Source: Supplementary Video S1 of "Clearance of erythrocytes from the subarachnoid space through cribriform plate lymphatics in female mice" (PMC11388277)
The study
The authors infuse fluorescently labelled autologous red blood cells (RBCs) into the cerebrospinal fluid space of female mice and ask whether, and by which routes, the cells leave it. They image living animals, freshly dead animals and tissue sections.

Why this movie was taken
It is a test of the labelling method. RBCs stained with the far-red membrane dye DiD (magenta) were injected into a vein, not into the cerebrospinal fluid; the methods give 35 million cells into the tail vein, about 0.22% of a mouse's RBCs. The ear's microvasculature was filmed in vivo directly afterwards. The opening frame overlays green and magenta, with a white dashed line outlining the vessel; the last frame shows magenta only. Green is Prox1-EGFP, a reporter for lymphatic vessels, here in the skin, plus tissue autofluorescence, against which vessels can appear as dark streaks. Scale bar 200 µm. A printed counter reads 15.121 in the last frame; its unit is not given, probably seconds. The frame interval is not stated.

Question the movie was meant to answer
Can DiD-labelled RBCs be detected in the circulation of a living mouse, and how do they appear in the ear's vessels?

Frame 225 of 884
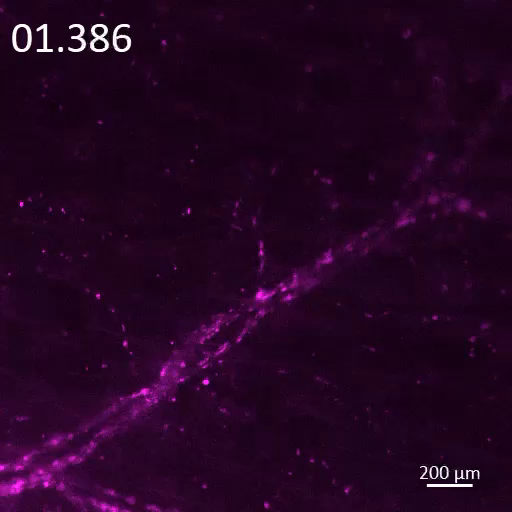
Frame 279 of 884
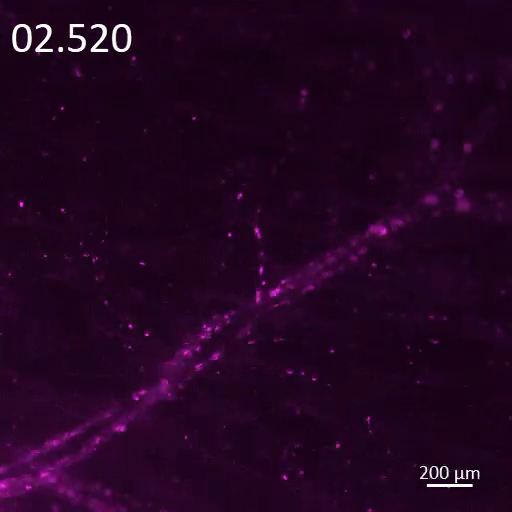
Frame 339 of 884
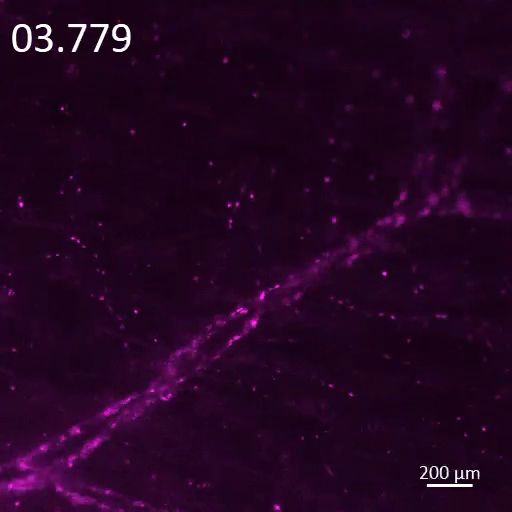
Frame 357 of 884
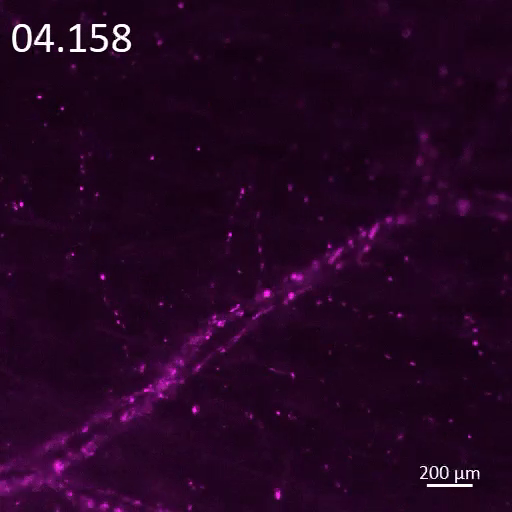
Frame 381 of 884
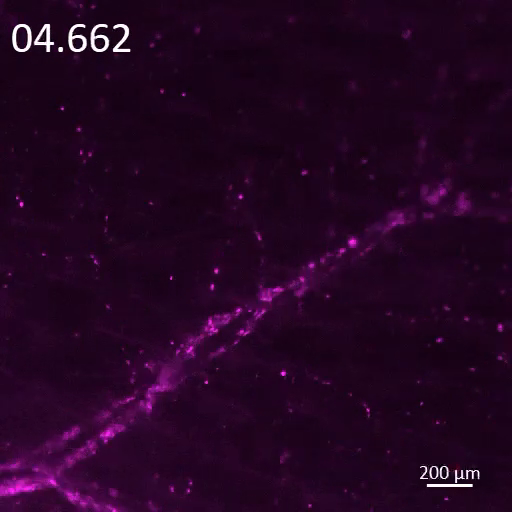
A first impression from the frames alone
Labelled cells are spaced more closely in the fine vessels than a 0.22% label predicts. Seen: rows that look single-file hold dots roughly 50 to 90 µm apart, for example in the slanting venule at frames 225, 452 and 831. Known: mouse blood has about 9 to 10 million red cells per µL, so 0.22% labelling gives about one labelled cell per 48,000 µm³ of blood. Inference: a 75 µm spacing needs a lumen near 30 µm even at full systemic haematocrit, and a 6 to 8 µm capillary should show about one cell per millimetre or more. Either these vessels are wider than their dot rows suggest, or the rows are cell-rich bursts, or labelled cells are locally enriched through poor mixing or uneven splitting at branches. An imaging alternative is that each image sums several exposures, so one fast cell appears as a row of dots. Rows about one inter-image step long would fit that. This affects how dots are turned into cell numbers.

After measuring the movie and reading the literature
Close cell spacing mostly reflects wider vessels
Glowing red cells in fine ear vessels look crowded in chosen images, but averaged over the film they are within about twofold of what the injected dose predicts in most traced vessels, a margin this film cannot settle.

The missing test comes first: nobody measured the lumens with a plasma dye or the labelled fraction in blood, and neither can be done from this file. The verdict therefore concerns the size of the apparent mismatch, not its cause.

With about one red cell in 450 labelled, cells in narrow vessels should be far apart. The first reader saw gaps of 50-90 µm. Such gaps exist: 8 of 12 measured in the slant vessel at the three cited images fall in that range. They are not the movie average. Across 119 distinct images, seven main vessels average 144-458 µm per cell. Slant images averaging 90 µm or less number 12 of 119.

The dose then requires lumens of at most 20.8 µm, not 30. I estimated lumens from the sideways scatter of cells. Synthetic vessels showed this reads too wide, so I corrected it. Observed density then agrees with dose within twofold in 11 of 13 traced paths, with median ratio 1.48. Density also rises with estimated width. Several rows are probably small venules or arterioles; that is inference.

Evidence against a clean match is substantial. A more sensitive threshold leaves 7 of 13 within twofold; an assumed small-vessel haematocrit of 0.7 leaves 6, and lumens 2 µm narrower leave 5. One thin loop exceeds twofold at every threshold. Gaps are slightly more clustered than shuffled gaps, 24.7% against 21.2% in the 50-90 µm range, though repeated sightings of the same cells overstate this. Trunk light, if anything, ran high. A modest excess remains possible.

The multiple-exposure idea fails where it can be tested: slow cells in one branch appear once per image and advance steadily. Four vessels show a clear between-image travel step without a matching within-image spacing; three are weak or too sparse.

S5 cannot repeat the test, with one moving cell in 40 images. In the text searched and figures opened (1, 2, 5 and two supplementary pages), the paper does not report S1 density. Fig. 5i counts cells after a different infusion. The nearest opened study counted DiD-labelled cells per vessel in rat retina as a haematocrit proxy and found strong variation. Verdict: close gaps are real in chosen images; the large mismatch is not established; a factor of about two is unresolved.

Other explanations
1. Modest local enrichment (mixing, uneven splitting), about 15%. FOR: median 1.75 at threshold 10; loopR is above 2 at all three thresholds (2.4-2.6); reduced tube haematocrit would enlarge it; filming began directly after injection. AGAINST: up3 is below prediction (0.23-0.48); several paths fall to or below 1 at threshold 25. Cause untested.
2. Cell-rich bursts, about 10% as a main cause. FOR: counts persist between images (lag-one correlation 0.20-0.60) and gaps are slightly clustered; persistence is also expected when slow cells are counted twice. AGAINST: count variance/mean is 0.66-0.91 at threshold 15, though it reaches 1.12 and 1.16 in the row across at stricter thresholds; averaging over the movie includes any bursts.
3. Several exposures per image, about 3%. Tested: join2 kymograph shows continuous single tracks, e.g. 16, 19, 22, 25, 28, 30, 33, 35 px in successive images. Between-image pair correlation shows a travel step in slant, join2, across and lower, with no matching within-image peak; join is weak and up3 and right2 are too sparse to decide.
4. Noise or stationary dots, about 2%: median subtraction, off-path background of 0.2-0.8/mm and visible motion speak against it.

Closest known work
PMC10622421 (opened in passages) is nearest: DiD-labelled RBCs in rat retina, label 1.72% by volume estimate, cells counted per vessel as a haematocrit proxy, strong variation in space and time. Different: rat retina, confocal, higher label. It found in vivo diameters 2-2.5 times histological ones, a warning that applies to my widths. PMC11367956 (opened in passages): 40-50 million DiD-labelled RBCs in mouse heart, for velocity. PMC10385109 (abstract from search only): uneven RBC partitioning in microchannels. Left as new: only an approximate dose-versus-density check in mouse ear, with no new biology.

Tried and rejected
My first draft compared densities with uncalibrated scatter widths and said the mismatch disappears; a check showed those widths read high, so that is withdrawn. It also said shuffled gaps match almost exactly; a check found slight clustering, so that is narrowed. Trunk light gave 174-254 cells/mm; this looks high for the apparent width, but haze and tissue background make it unusable. S5 peak density was overlay-contaminated and was redone without overlay. A check failed on syntax. Green-channel lumen was not usable by eye: no dark streak is clear at the fine vessels.

